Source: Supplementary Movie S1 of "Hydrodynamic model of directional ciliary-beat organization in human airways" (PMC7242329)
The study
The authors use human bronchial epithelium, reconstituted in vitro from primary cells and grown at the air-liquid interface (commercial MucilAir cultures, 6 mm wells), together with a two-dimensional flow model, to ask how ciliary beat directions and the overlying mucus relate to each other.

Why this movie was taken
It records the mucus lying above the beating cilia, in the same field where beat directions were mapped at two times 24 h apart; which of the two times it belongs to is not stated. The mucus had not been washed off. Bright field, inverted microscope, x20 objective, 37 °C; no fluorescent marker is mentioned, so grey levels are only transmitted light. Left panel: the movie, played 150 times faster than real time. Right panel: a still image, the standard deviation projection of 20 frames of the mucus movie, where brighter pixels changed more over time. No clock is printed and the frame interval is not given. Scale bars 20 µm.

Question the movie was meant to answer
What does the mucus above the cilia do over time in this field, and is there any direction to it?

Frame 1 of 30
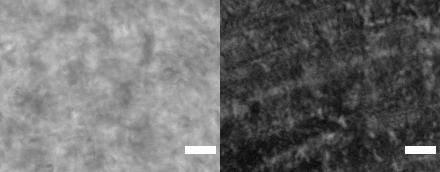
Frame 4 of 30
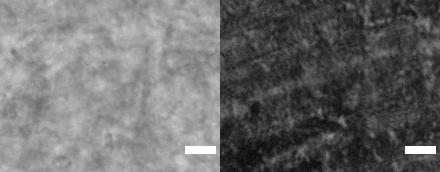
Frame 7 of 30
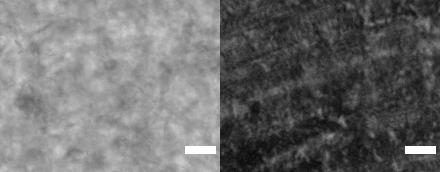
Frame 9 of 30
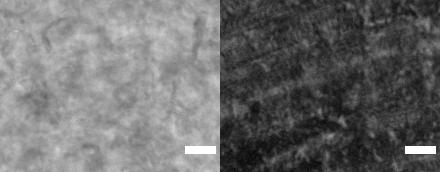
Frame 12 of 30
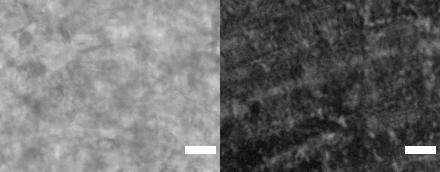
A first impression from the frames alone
The mucus may be creeping very slowly for a ciliated airway surface. Seen: inclusions advance about 3-4 µm per frame. Background: playback is 150 times real time. Inference: real speed is step size times playback rate divided by 150. If the file plays at 5-30 frames per second (an assumption, since the rate is not given), this is only about 0.1-0.8 µm/s. Established knowledge: cilia beat several times per second, and healthy mucociliary transport is usually tens of µm/s or more. The gel would then move far less than a cilium length per beat. It could be concentrated, tethered to the surface or rim, weakly engaged by the cilia, or driven by partly cancelling beat directions. It could even be drawn by drying or leakage at the edge of the well. A slow, steady, one-way creep bears on whether mucus stress could reorient cilia over 24 h.

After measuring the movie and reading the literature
Airway mucus turns as one slow sheet
In one field of lab-grown human airway lining, the mucus layer moves as a nearly rigid, gently turning sheet, and if the paper's "150 times faster" label is right it moves below about 1 µm per second, although the file carries no clock to confirm that.

What could not be tested comes first. The movie carries no clock, and there is one mucus field, with no fluid-addition or ciliary-arrest control. The absolute speed therefore rests on the paper's 150x label, and the cause of any slowness is untested.

The measured part is right. Inclusions move up and to the right by 3.8-3.9 µm per frame at about 19-20°, consistently over several frame gaps, with a flat scrambled control. The tissue behind stays put.

The mucus behaves as one turning sheet. All 30 overlapping windows show the flow, with direction falling from about 23° on the left to 14° on the right; the search was centred on the expected shift. Turning is several times stronger than stretching, about a point roughly 670 µm away; a synthetic straight flow gives almost none. A first tracker put two inclusions well below the sheet speed. Re-tracked over longer steps, 5 of 5 agree within 9%, one of them noisily. The step also shrinks by 18%, in both halves; slight convergence exists too, so drying is not excluded.

At 7-30 frames per second, 150x gives 0.18-0.77 µm/s; tens of µm/s would need more than a thousand frames per second. Cilia in S2 beat near 7-10 Hz. Reduced to S1 resolution, S2 still rebounds at the beat period and S1 does not, so S1 is unlikely to be a real-time 40 fps clip, though other sampling rates remain possible.

Some evidence does not help or points the other way. S2 shows no fast mucus, but its washed panel looks the same, so mucus may be out of focus. A weak S2 signal lies along the flow at 27-40 µm/s; similar signals in other directions in the washed panel make beating waves the likelier source.

The paper reports the direction, and its Fig. 1 arrow agrees with mine. I found no speed. Its model gives 27 µm/s, so this field would run tens of times slower. Fig. S1 concerns washed tissue.

Slow native mucus at 1.2-2.7 µm/s is known in this commercial culture, and rigid mucus turning is known from the same group. What is left as new is one field that turns unusually slowly, if the label is right, above cilia reported to realign within 24 h. Whether such slow flow causes realignment is untested. Original timestamps would settle the first question.

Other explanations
1) Wrong 150x label: about 12%. For: no clock; frame interval absent from the text, Methods and supplement passages read. Against: the supplement states it; no beat-period rebound. 2) Near the centre of an otherwise fast swirl, as sole cause: about 5%. The centre lies about 670 µm away; at an assumed 10 s per frame (15 fps) a rigid sheet would reach only about 2 µm/s at a 3.25 mm rim, against about 200 µm/s reported earlier. The extension to the rim is assumed. 3) Drying, leakage or settling as driver: about 12%. For: slowing; mean brightness rises 107.9 to 112.1; a small negative divergence (-0.0017, sd 0.0003), about a seventh of the vorticity and unlike the synthetic control, shows slight convergence. Against: turning dominates; humidified air in Methods. Not excluded. 4) Stage drift: about 2%; background keeps zero-shift r 0.67 at lags 3-6 while inclusions cross it. 5) Slowing from inclusions at different depths passing through focus: not excluded.

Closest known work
PMC13635642 (opened, passages), nearest for speed: native mucus debris in MucilAir at 1.2-2.7 µm/s (3 donors); minimal in CF culture until PBS, then about 11.6-fold faster. Same product, unwashed, slow, one-way; measured clock and depth. S1 is probably several-fold slower. PMC5799192 (opened, passages), nearest for form: same group; mucus turns like a rigid body at constant angular velocity, about 200 µm/s at the chamber edge. Same form, much faster. PMC4975472 (opened, passages): mucus hurricanes, speed about linear with radius. PMC6174573 (opened, passages): MucilAir Nasal about 80-93 µm/s after added liquid. PMC8151306 (opened, passages): hyperconcentrated mucus adheres and stops. LEFT AS NEW: only that one field's sheet turns this slowly (if 150x holds) and slows within the movie.

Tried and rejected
Lag-1 speed: biased low; first two and last frames lock to static texture. In the lag-2 local grid without background trend removal, 3 of 20 windows locked to zero motion; all 30 windows at lag 3 did not, but that search was restricted to near the expected shift, so 30 of 30 is not an unguided count. S2 as an independent speed test: 27 µm/s at S1 contrast would raise slow change to 0.24-0.29 (0.026-0.034 at 30% contrast); panels a and b show 0.005-0.010, but washed panel c shows 0.009-0.012, so mucus may simply be out of focus. Mucus drift in S2: none detected, residual peaks inconsistent. Frequency search in S2: its strongest peak in panel b lies along 19° at 27-40 µm/s (1.15-1.27 times median), which on its face favours fast flow; washed panel c has similar peaks in other directions (1.24) so I attribute it to beating waves, not proven. Matching S1 background to S2 to date the movie: r about 0.2, failed.

